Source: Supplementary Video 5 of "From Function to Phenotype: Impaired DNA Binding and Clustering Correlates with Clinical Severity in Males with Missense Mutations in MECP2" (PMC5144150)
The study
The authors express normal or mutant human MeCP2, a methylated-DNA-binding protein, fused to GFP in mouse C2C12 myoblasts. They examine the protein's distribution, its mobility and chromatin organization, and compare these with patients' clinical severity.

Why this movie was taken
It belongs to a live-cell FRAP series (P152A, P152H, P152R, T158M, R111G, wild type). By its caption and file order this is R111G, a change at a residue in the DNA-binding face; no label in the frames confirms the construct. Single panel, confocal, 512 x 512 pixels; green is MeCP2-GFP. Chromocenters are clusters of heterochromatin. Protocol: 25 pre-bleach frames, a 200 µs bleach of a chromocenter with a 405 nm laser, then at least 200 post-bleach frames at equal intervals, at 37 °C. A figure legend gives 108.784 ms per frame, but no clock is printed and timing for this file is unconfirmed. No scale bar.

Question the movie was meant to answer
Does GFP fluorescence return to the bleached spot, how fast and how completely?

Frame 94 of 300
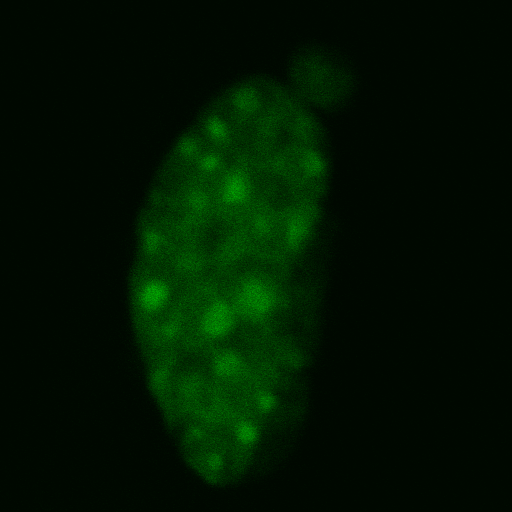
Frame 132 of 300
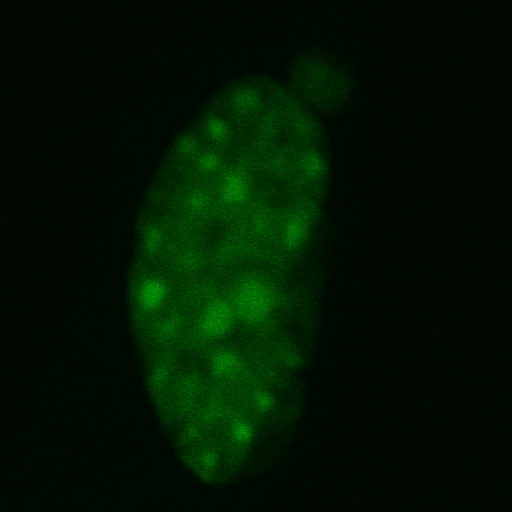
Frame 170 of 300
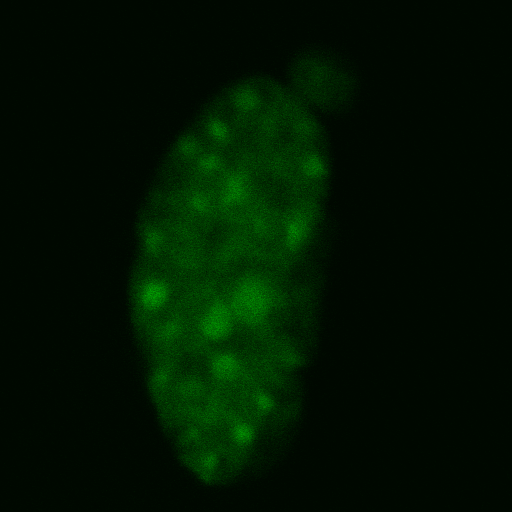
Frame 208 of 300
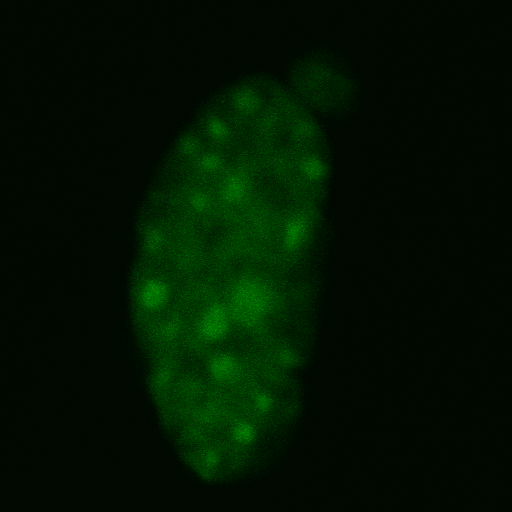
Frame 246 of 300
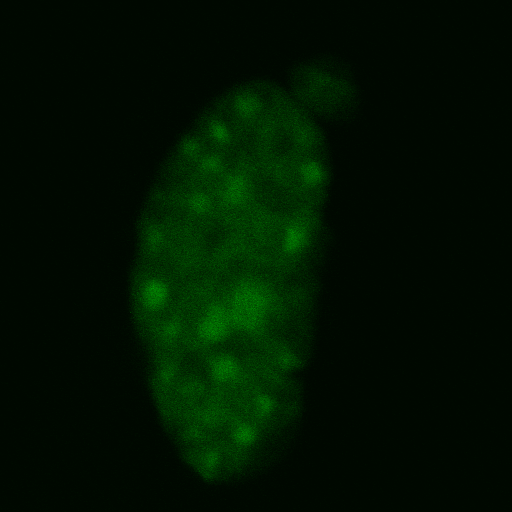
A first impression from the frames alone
A bleached chromocenter widens while keeping its peak signal, which plain defocus does not readily explain. Seen: this chromocenter is a compact round spot before the bleach and still fairly round at frame 56. It then spreads gradually, and by frames 231-300 it looks roughly a third wider or more by eye, while the unbleached chromocenter at the opposite nuclear edge stays compact. The notes put its loss-corrected peak at about 95% of the original. Established: moving an object out of a confocal section normally lowers its peak as it blurs. Inference: a wider spot with a preserved peak means more total signal in the section. The section may have moved into a broader part of the cluster, a second cluster may have tilted into view, or irradiated heterochromatin may have loosened or gained MeCP2 binding. Damage-linked chromatin relaxation is known from other laser experiments. Against damage, the neighbouring chromocenter was bleached more completely but does not widen as clearly.

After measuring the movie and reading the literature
A laser-bleached chromatin cluster slowly widens
In one mouse muscle-precursor nucleus, a chromatin cluster partly hit by a 405 nm bleach became about 17-20% wider while its contrast fell; tilt of the nucleus or laser-loosened chromatin, an effect already published for these cells, could each explain it.

The reader saw a partly bleached chromocenter spread in an R111G FRAP movie. The spread is real but smaller than described by the direct width measure. Its half-maximum radius grows from 14.0 to about 16.75 px and is already rising by frames 33-52. Its loss-corrected centre stays at 88-92%. The unbleached cluster at the opposite edge hardly changes. It is not unique: 1 of 20 unbleached clusters in the nucleus widens as much at half maximum, and the fully bleached neighbour widens only 6-8%.

The inference of more total signal is not secure. A Gaussian on a planar background doubles the excess; enlarging the original profile 1.20 times with contrast 0.72 keeps it constant. Signal in the surround rises, so material entering the plane is possible.

No file contains the tests that would settle cause: a 488 nm or mock bleach, a DNA label, a damage marker, a z-stack. Two causes remain. Tilt is visible: some upper clusters fade, a right-edge cluster regains brightness, and the spot slides about 9 px from the motion of unbleached clusters. A response to the 405 nm pulse is suggested by the companion movies. The bleached target has the greatest final half-maximum width change in 5 of 6 movies, R111G being the exception.

That count weakens under other readings: 4 of 6 at the 30% threshold, 4 of 6 at 70%, 4 of 6 for growth after the bleach alone. Two of three weakly hit clusters do not widen. The bleached cluster is displaced beyond the control median in R111G, P152R, wild type and P152H, but not in P152A or T158M. Wild type and P152H refill from the edge, and wild type has one unsaturated control. Each construct has one cell.

The paper's FRAP figure plots recovery, half time and mobile fraction; I found no width over time in the text, figures 2-4 or supplement. Timing is inconsistent between legend and headings, so rates here are in frames.

The nearest known work makes a laser response ordinary. Chagin and colleagues found 1.4-fold area at 60 s and 1.6-fold at 120 s after 405 nm irradiation of MeCP2-GFP chromocenters in C2C12 cells, with no significant increase at 488 nm. Fortuny and colleagues saw larger decompaction confined to UVC-hit chromocenters.

I put laser-driven loosening at about 0.5 as a main cause across these six cells and 0.4 for this spot, with tilt about equal. What is seen is widening; loosening and damage are untested.

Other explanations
1. Tilt or section drift bringing a broader part of the cluster, or a second one, into plane. For: U falls 146 to 114 and t 132 to 107, while R goes 117 to 133 late; T leaves the affine motion by about 9 px; surround brightens 52 to 70. T's displacement exceeds the control median. Against: widening is visible by frames 33-52, when residuals are still small (0.8 px at 13-32, 1.6 px at 73-92); the bleached target also tops the other five nuclei at half maximum. Probability main cause for T: about 0.45, so not separable from the preferred account.
2. Plain defocus. For: blur plus an added base fits moderately. Against: blur broadens E and S in the positive control, yet E and S change little in the movie; enlargement fits T better. About 0.1 alone.
3. Recovery-shape artefact. Wild type and P152H start as rings, so their growth after the bleach is not clean evidence; weaker for R111G and T158M.
4. Extra MeCP2 binding: not needed by the enlargement fit, not excluded because excess is background-dependent.
5. Nuclear swelling in R111G: area 56540 to 57332 px, too small.

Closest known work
PMC6949026 (Chagin 2019), opened in part, is nearest: same C2C12 cells, MeCP2-GFP, 405 nm hit on a chromocenter; area x1.4 at 60 s and x1.6 at 120 s (n = 19-22), lasting about 2 h, no significant increase with 488 nm. Left as new: only a possible occurrence in these six FRAP cells, five with mutant MeCP2 by caption.
PMC8065061 (Fortuny 2021), opened in part: UVC laser decompaction restricted to damaged mouse chromocenters, up to sixfold. Differs: UVC, Hoechst, longer times.
PMC6690239 (laser micro-irradiation methods): seen in search only, not opened.

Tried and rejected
Joint two-Gaussian fit: 2.2-fold integrated rise, not accepted because width and background trade off. Half-maximum radius: blur control showed it hardly responds for T (14.0 to 14.25 px at 11 px blur) while responding for E and S, so blur and magnification models were fitted as well. Maximum-slope edge: noisy for R111G; a check output was cut off, so a check is used for the other movies. Combined rank probability across movies not reported: one chosen target per cell, few valid controls. The claim that damage is the more likely cause for T than tilt was dropped after a check.

